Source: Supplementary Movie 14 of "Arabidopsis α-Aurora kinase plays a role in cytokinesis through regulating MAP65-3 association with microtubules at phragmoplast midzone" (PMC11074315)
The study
The authors study cell division in Arabidopsis thaliana root cells, asking how the kinase α-Aurora and the microtubule cross-linking protein MAP65-3 are related. They image living root meristem cells of 5-day-old seedlings by confocal microscopy, comparing mutants and altered forms of MAP65-3.

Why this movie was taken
It films one of two altered forms of MAP65-3. In this form, called AA, two serines (S528 and S570) are changed to alanine, so they cannot be phosphorylated. It is fused to GFP and expressed from the MAP65-3 promoter in map65-3 mutant plants. The plants also carry mCherry-TUB6, a tubulin that marks microtubules. Three panels: left, MAP65-3 AA-GFP alone (grey); middle, microtubules alone (grey, labelled mCherry-MTs); right, merge with MAP65-3 AA in green and microtubules in red. The printed clock runs from -14:20 to 22:20, apparently min:s, which would be about 20 s per frame over 111 frames; what time zero marks is not stated. No scale is given.

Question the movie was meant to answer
Where is this form of MAP65-3 relative to the microtubules as a cell divides, and how do both change over time?

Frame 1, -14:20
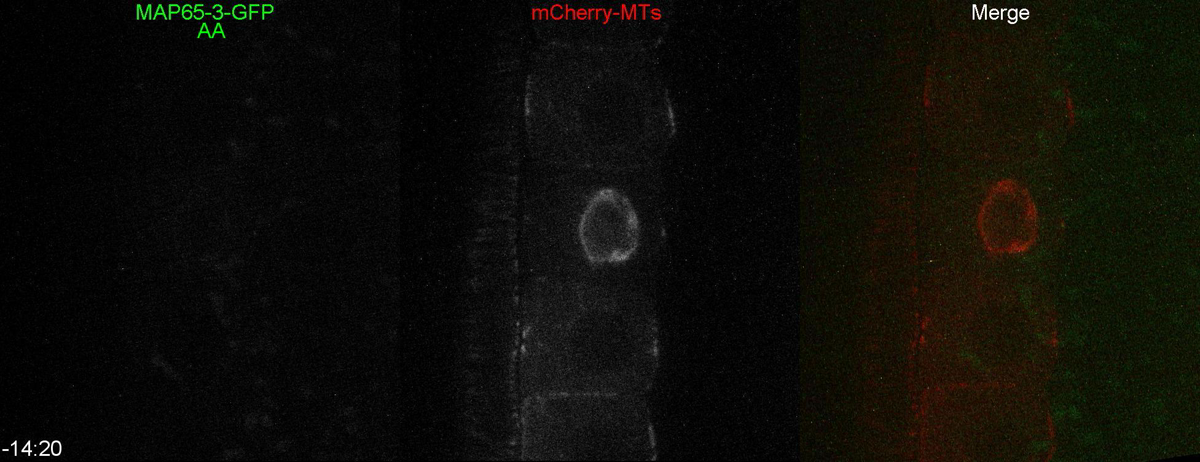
A root meristem cell is preparing to divide, probably in prophase. Its tubulin is concentrated in a shell around the nucleus, thicker at the two ends facing the end walls, as expected where spindle poles form without centrosomes. The nuclear interior excludes tubulin, so the envelope is probably still intact. Its side cortex is nearly bare except for a faint spot level with the nucleus, possibly the remnant of a preprophase band, the microtubule ring that marks the future division site. Neighbouring cells keep microtubules at their side walls, either interphase cortical arrays or bands seen edge-on.

From other work, the perinuclear array becomes a bipolar spindle, and after chromosomes separate, a phragmoplast assembles and expands outward, guiding vesicles that build the cell plate. MAP65-3 cross-links antiparallel microtubules at the phragmoplast midline; without it, cytokinesis often fails. The AA form cannot be phosphorylated at S528 and S570, so the movie tests whether blocking these sites, perhaps α-Aurora targets, changes when and where the protein binds.

For now, MAP65-3 AA is not detectable above background on the perinuclear microtubules. Either little protein is present yet, or it is too dispersed to see; loss of phosphorylation at these sites has not produced visible binding to this array.

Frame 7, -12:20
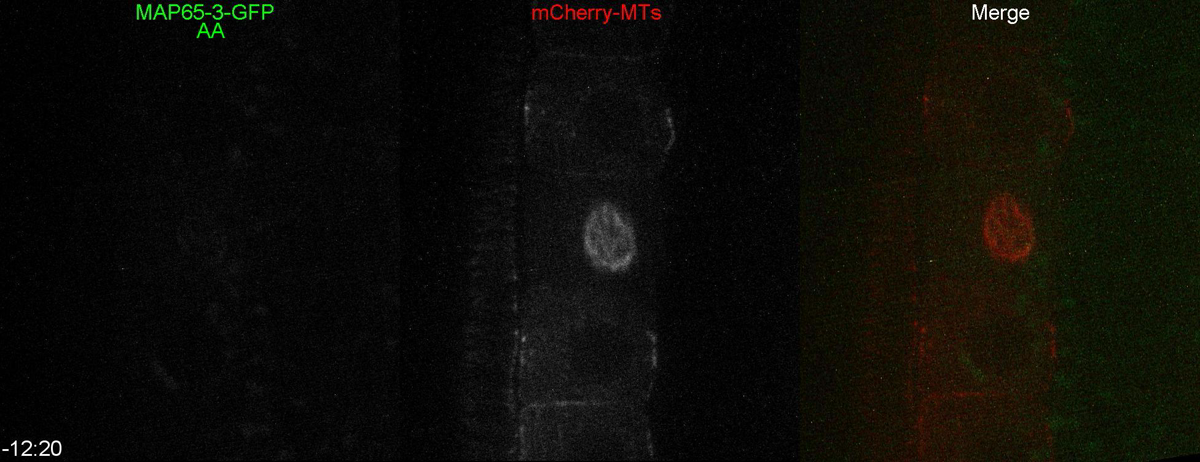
The cell has passed from prophase into prometaphase: its nuclear envelope has probably broken down, letting microtubules into the space that had excluded them. The tubulin shell first tightens, then from about -13:20 its dark interior fills with signal, and by -12:20 fibres run through it roughly along the cell's long axis. Loss of the barrier would let microtubules from the polar caps reach chromosomes, while new ones nucleate among them. The array is still rounded, with broad ends, so this is an early spindle that has yet to focus and align its chromosomes, which are unlabelled here.

The faint cortical spot beside this nucleus has faded, consistent with a preprophase band finishing disassembly. The cell below keeps paired side-wall patches level with its nucleus, probably a band still in place.

MAP65-3 AA shows at most a faint haze over the young spindle, barely above background, so strong binding has not accompanied spindle assembly so far.

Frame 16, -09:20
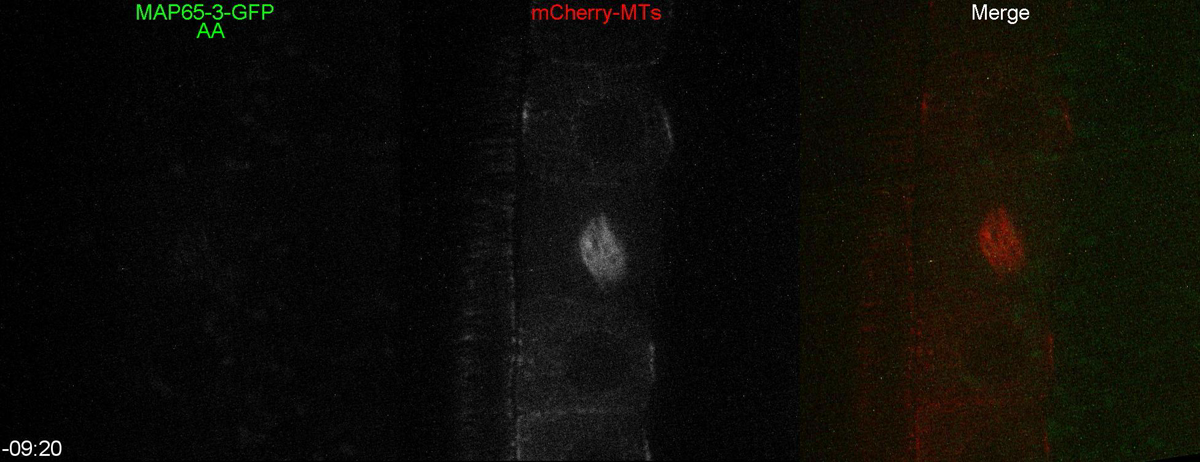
The dividing cell is turning its loose prometaphase array into a compact bipolar spindle. Between -12:20 and about -11:00 the tubulin loses its bright rim as microtubules fill the middle. The array then narrows steadily, and by -09:20 it tapers at both ends, with fibres running roughly along the cell's long axis, slightly tilted. Bundling by motors and cross-linkers, together with capture by kinetochores, probably gathers the fibres. The small dark gaps among them may be chromosomes, but without a DNA label, alignment at metaphase cannot be confirmed.

MAP65-3 AA still gives no more than a faint haze over the spindle, with no midzone line. Blocking phosphorylation at S528 and S570 is therefore not enough to produce conspicuous binding here, though low protein level remains an alternative.

In the cell below, the cortical patches attributed to a preprophase band weaken, mainly on one side. Because that cell still has a tubulin-free nucleus, and focus may have drifted, this need not mean its band is disassembling.

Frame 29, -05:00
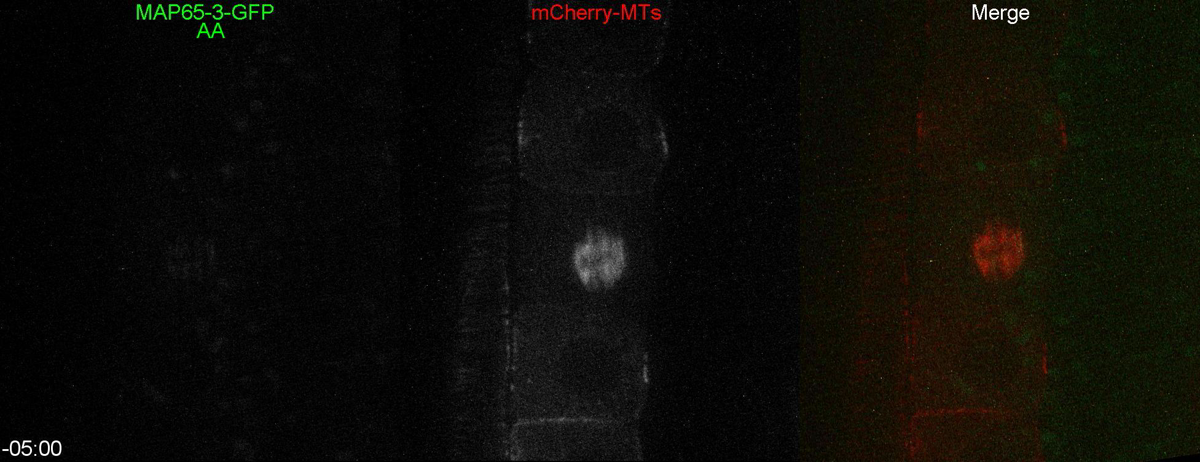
The spindle is maturing from a tapered, tilted array into a short, broad barrel, probably reaching metaphase. From -09:20 to -07:00 it remains tapered and tilted; it then shortens and widens, its axis comes closer to the cell's long axis, and by -05:00 its microtubules form several thick parallel bundles with blunt ends. These are probably kinetochore fibres, bundled as chromosomes become attached and pulled from both poles. A faint, uneven dark zone across the middle at -05:00 could be chromosomes aligned at the equator. The onset of anaphase is an alternative, but separated half-spindles are not yet evident.

MAP65-3 AA becomes slightly clearer over this interval, as faint stripes along the spindle by about -06:20 to -05:00. The AA form therefore seems to associate weakly with spindle bundles, though still without a concentrated midzone line. Without the unmodified protein for comparison, this cannot be attributed to the lost phosphorylation.

The cell below keeps its nucleus tubulin-free and a cortical patch at one side, so its probable preprophase band has not clearly disassembled.

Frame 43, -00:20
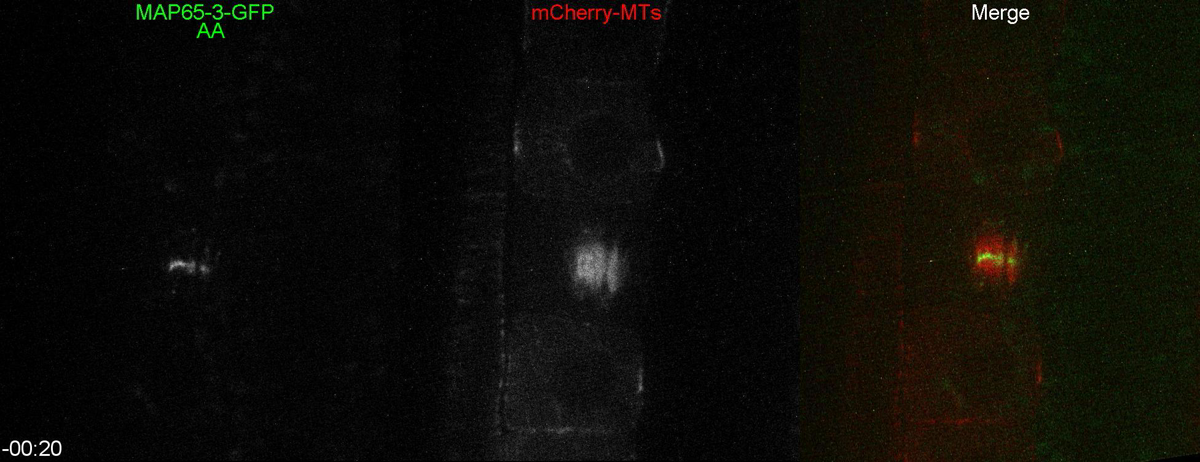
The cell has probably passed through anaphase and is converting its spindle midzone into an early phragmoplast. From about -04:20 to -01:40 the spindle narrows and lengthens by about a third, as expected if anaphase is stretching it, which favours metaphase at -05:00. MAP65-3 AA builds up over these same minutes rather than all at once: its signal on the bundles more than doubles by -02:00, still mostly as stripes. It then gathers at the equator. The bundles brighten at their middles from about -02:00, an uneven line is clear by -01:40, and by -00:20 this line is sharp while the stripes have mostly faded. From about -01:00 the microtubule array shortens from its polar ends, leaving bundles that straddle the line. Probably, separating chromosomes leave antiparallel microtubules overlapping at the midzone, where the cross-linker binds best, while falling CDK activity may allow that binding. In other work MAP65-3 likewise first appears in the middle of the central spindle after anaphase onset, then concentrates at the phragmoplast midzone (PMC9643714).

Phosphorylation at S528 and S570 is therefore not required for MAP65-3 to concentrate at the midzone, and blocking it did not cause an obvious midzone line before the spindle had lengthened. Whether recruitment is early, late or weaker than normal needs the unmodified protein.

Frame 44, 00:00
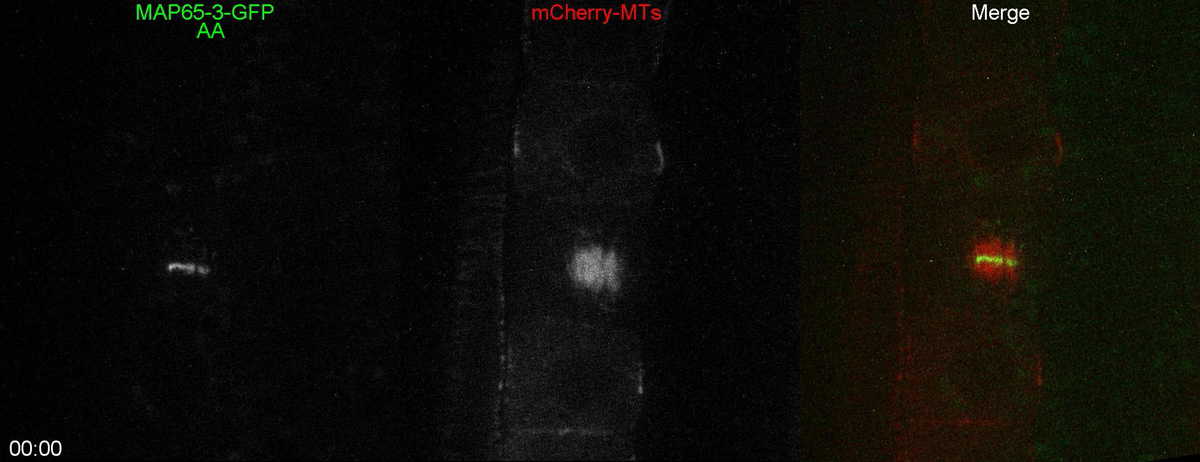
The young phragmoplast is consolidating: within 20 seconds, separate midzone bundles come together as one more continuous array. At -00:20 a bundle on one side stood apart, with its own spot of MAP65-3 AA. By 00:00 that gap has narrowed, the side bundle has shortened at its polar ends, and MAP65-3 AA forms a straighter, nearly unbroken line across both parts. Probably, new microtubules fill the gaps while cross-linking brings neighbouring overlaps into register and the remaining spindle fibres depolymerise from their polar ends.

MAP65-3 AA stays confined to a narrow band while tubulin extends well to either side, so the AA form still distinguishes the presumed antiparallel overlap from the flanking microtubules. The array has not clearly widened toward the side walls, so outward expansion has not visibly begun. Time zero may have been set to this completed midzone line, but that is a guess.

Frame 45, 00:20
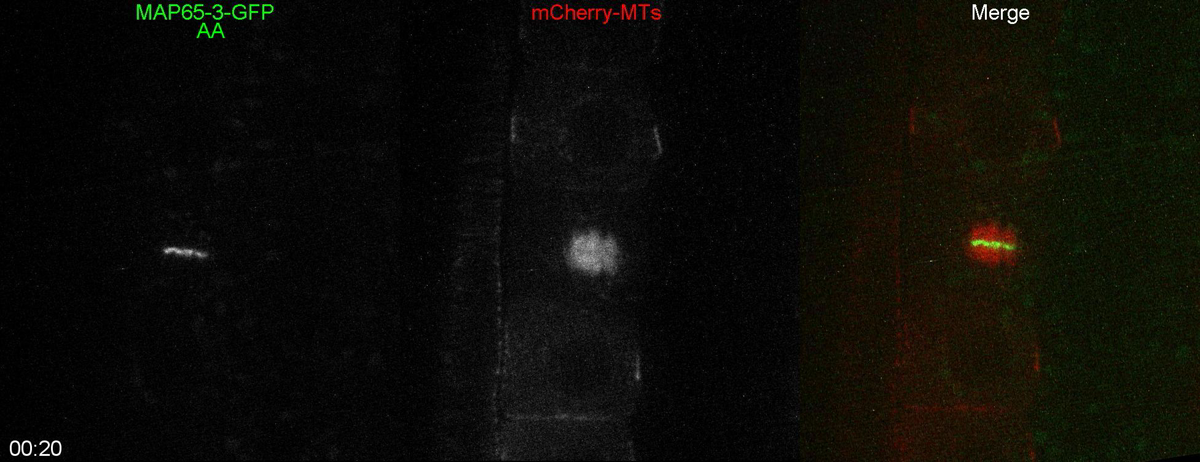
The young phragmoplast keeps consolidating, now mostly by closing its last internal gap. At 00:00 a cleft still separated the side bundle from the main array along nearly its whole length. By 00:20 tubulin partly fills the middle of that cleft, leaving notches mainly at the two polar ends. Joining at the equator first would fit new microtubules being added near the midzone and neighbouring overlaps being cross-linked there, though a slight focus change could also blur the cleft.

MAP65-3 AA forms a more continuous, slightly wavy line across both parts, still narrow compared with the tubulin on either side. The AA form therefore stays confined to the presumed overlap and has not spread along the flanking microtubules. Neither the line nor the array has clearly widened, so expansion toward the side walls is still not evident. The neighbouring cells shift together with the phragmoplast, so its displacement reflects movement of the root, not repositioning within the cell.

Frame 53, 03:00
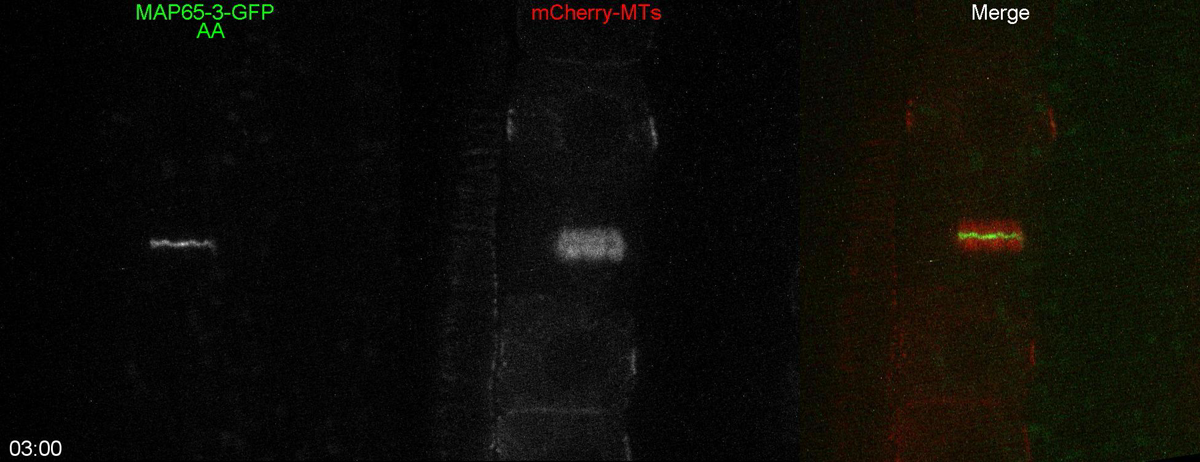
The phragmoplast has begun expanding outward, and its microtubules are becoming shorter along the division axis. Between 00:20 and 03:00 the tubulin array widens by roughly a third toward both side walls and loses about a quarter of its length from its polar ends, turning a rounded block into a flat, broad one. The change is gradual, and the cleft beside the former side bundle largely disappears by about 01:20. Probably, new microtubules are nucleated at the edges while older ones depolymerise at their distal ends, carrying vesicle delivery outward for the cell plate, which is unlabelled here.

MAP65-3 AA lengthens with the array, by nearly half, yet stays a thin, slightly wavy line along its middle. The AA form is therefore added at the newly formed edges and still excluded from the flanking microtubules, so phosphorylation at S528 and S570 is not needed to start expansion. The centre has not cleared of microtubules, so the array is still a solid disc, not a ring.

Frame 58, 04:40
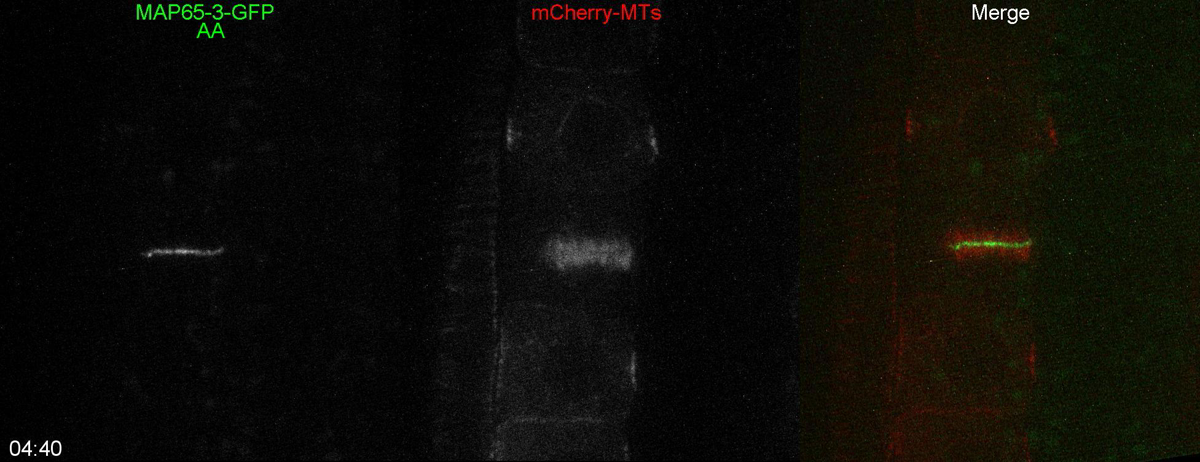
The phragmoplast keeps expanding outward as a solid disc, growing mostly by adding microtubules at its rim. The tubulin array and the MAP65-3 AA line each lengthen by about a quarter, slowly until about 04:00 and faster afterwards, with both edges advancing. The array hardly shortens further along the division axis, so growth at the edges now dominates. Because the array lies off-centre, one edge is close to the nearer side wall while the opposite edge still has open cytoplasm to cross. That leading edge looks looser and fainter, probably because its microtubules are newly nucleated and not yet well bundled.

MAP65-3 AA reaches into this edge as a faint, slightly bent tip, so cross-linking probably follows microtubule addition closely. It also persists through the centre without a gap, as does tubulin, so there is still no clearing into a ring.

In the cell above, tubulin outlines part of the nucleus more clearly between two persistent cortical patches, possibly a preprophase band cell approaching prophase, though a focus change could also explain this.

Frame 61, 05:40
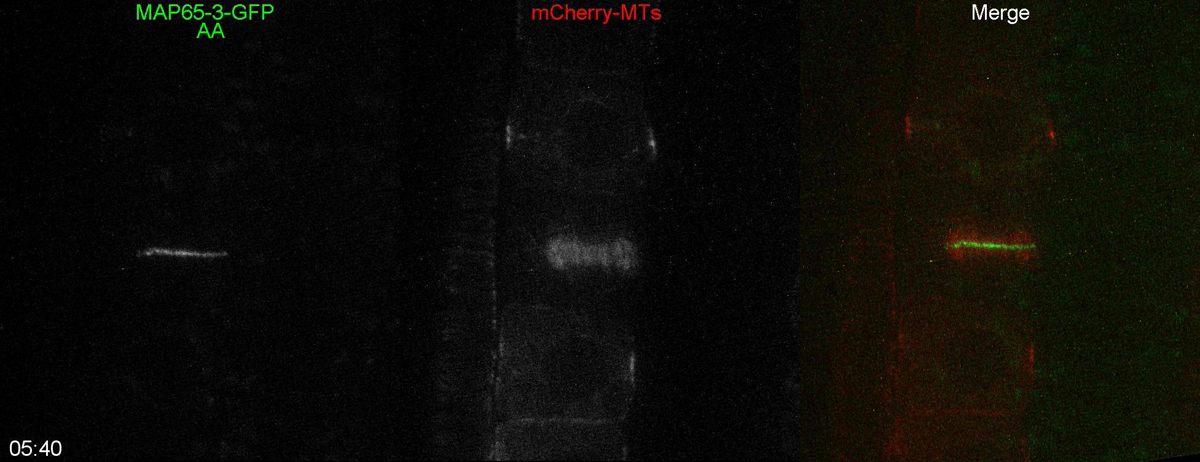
The phragmoplast is probably starting to change from a solid disc into a ring, losing microtubules from its older centre while its rim keeps growing. The tubulin array widens only slightly, by under a tenth, but its profile changes: from about 05:20 the two edges extend further along the division axis than the middle, giving a shallow dumbbell by 05:40. The edge facing open cytoplasm, loose and faint at 04:40, is now denser, as expected if its new microtubules have become bundled. In the centre, microtubules are probably shortening from their distal ends as the cell plate matures, though tubulin has not cleared there.

MAP65-3 AA lengthens with the array and becomes straighter, but stays continuous and bright through the thinning middle. The AA form has therefore not yet left the centre; persistent short overlaps could explain this, and only the unmodified protein would show whether its release is delayed.

In the cell above, the nuclear outline has become fainter again while both cortical patches persist, so the suggested approach to prophase is not supported.

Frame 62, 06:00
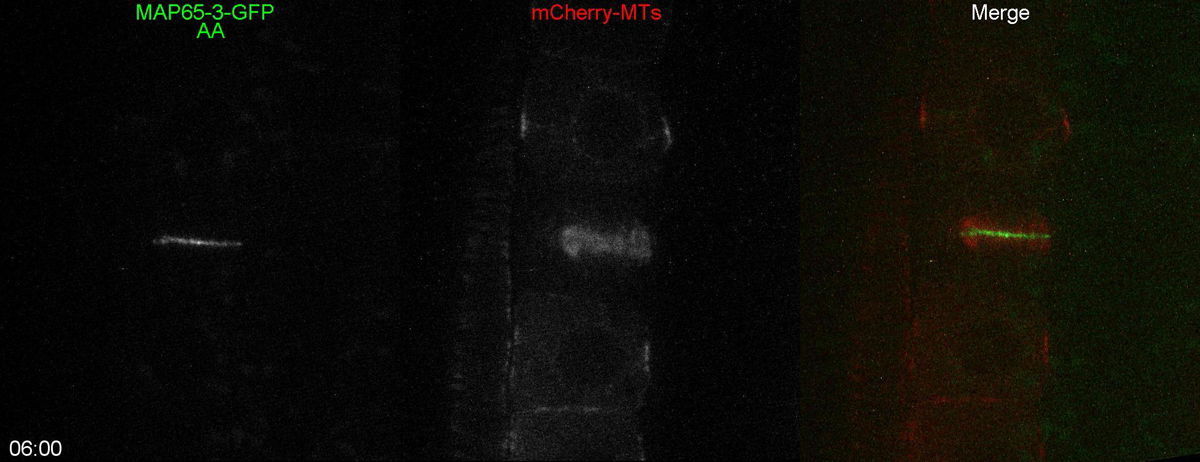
The phragmoplast is continuing its shift toward a ring, with microtubules in its older middle shortening while both edges keep their length. In these 20 seconds the tubulin array narrows further at the waist along the division axis, and the dumbbell seen at 05:40 becomes clearer. This supports the earlier reading of a starting disc-to-ring change, although tubulin still crosses the centre. The array has not measurably widened. The edge facing open cytoplasm is now its densest part, probably because microtubules are being nucleated and bundled there, while the opposite edge lies very close to the nearer side wall and has little room left to grow.

MAP65-3 AA remains one thin, continuous line of about the same length, still bright through the waist and fainter at its tip toward the open cytoplasm. Microtubules outside the overlap can therefore shorten without visible loss of the AA form from the midline, probably because short antiparallel overlaps persist there.

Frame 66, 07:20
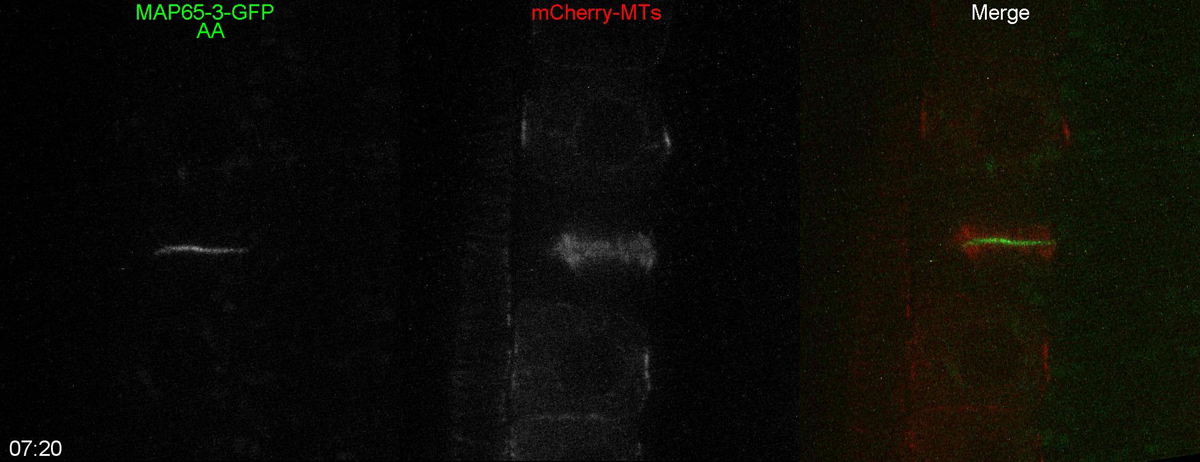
The phragmoplast has resumed widening while its disc-to-ring change goes on. The tubulin array broadens by roughly 10%, with both edges advancing, and its dumbbell shape sharpens as the edges flare away from the midline and the thinner middle persists. Edge microtubules are probably being nucleated while older central ones turn over, but tubulin still spans the centre, so no ring has opened. The edge nearest the side wall has now probably reached, or almost reached, the cortex, leaving most remaining growth to the opposite edge.

MAP65-3 AA lengthens by less than a tenth and remains continuous through the centre. At the open-cytoplasm edge, a faint fringe of tubulin extends slightly beyond its tip, which would fit new microtubules forming before enough antiparallel overlap exists to bind the cross-linker, though weak GFP signal could also explain it. The line changes from nearly straight to gently bowed by 07:00, suggesting the midzone and its presumed cell plate are still flexible.

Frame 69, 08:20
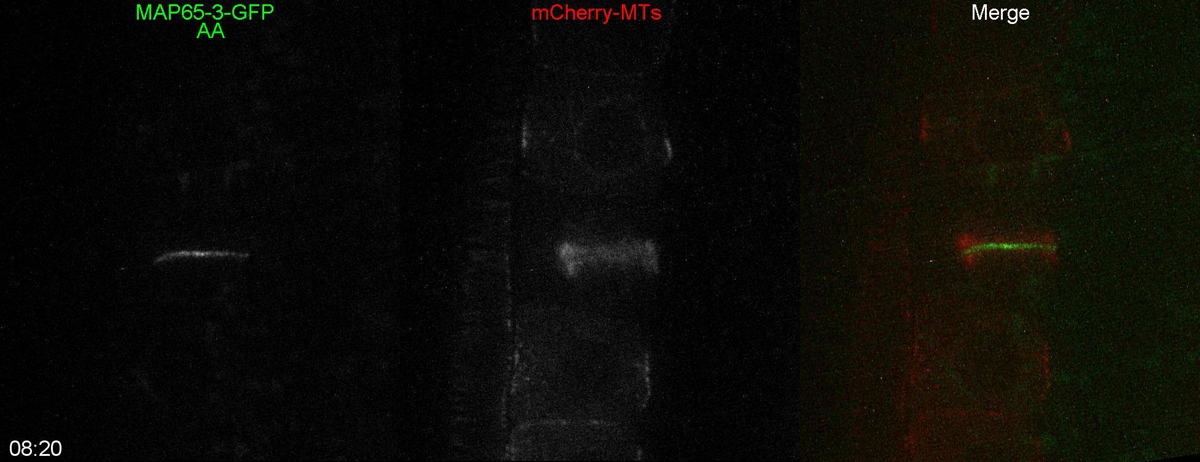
The phragmoplast spends this minute reorganising more than expanding: its older middle loses microtubules while both edges stay dense. The tubulin array keeps about the same width, but its waist becomes thinner and fainter, so the flared edges stand out more by 08:20. The loose fringe facing open cytoplasm becomes a denser, sharper edge from about 08:00, probably as its new microtubules are bundled, or because those that reached furthest were lost. Tubulin still crosses the centre weakly, so clearing is incomplete.

MAP65-3 AA barely lengthens and does not follow the tubulin loss. It remains continuous and is brightest through the middle, where microtubules are thinnest, and fainter at both edges, where they are densest. The AA form is probably held on short residual overlaps in the centre; whether that retention is abnormal requires the unmodified protein. Its tip toward the open cytoplasm bends progressively toward the cell below, together with the tubulin edge, suggesting that this edge is still adjusting its course before meeting the cortex.

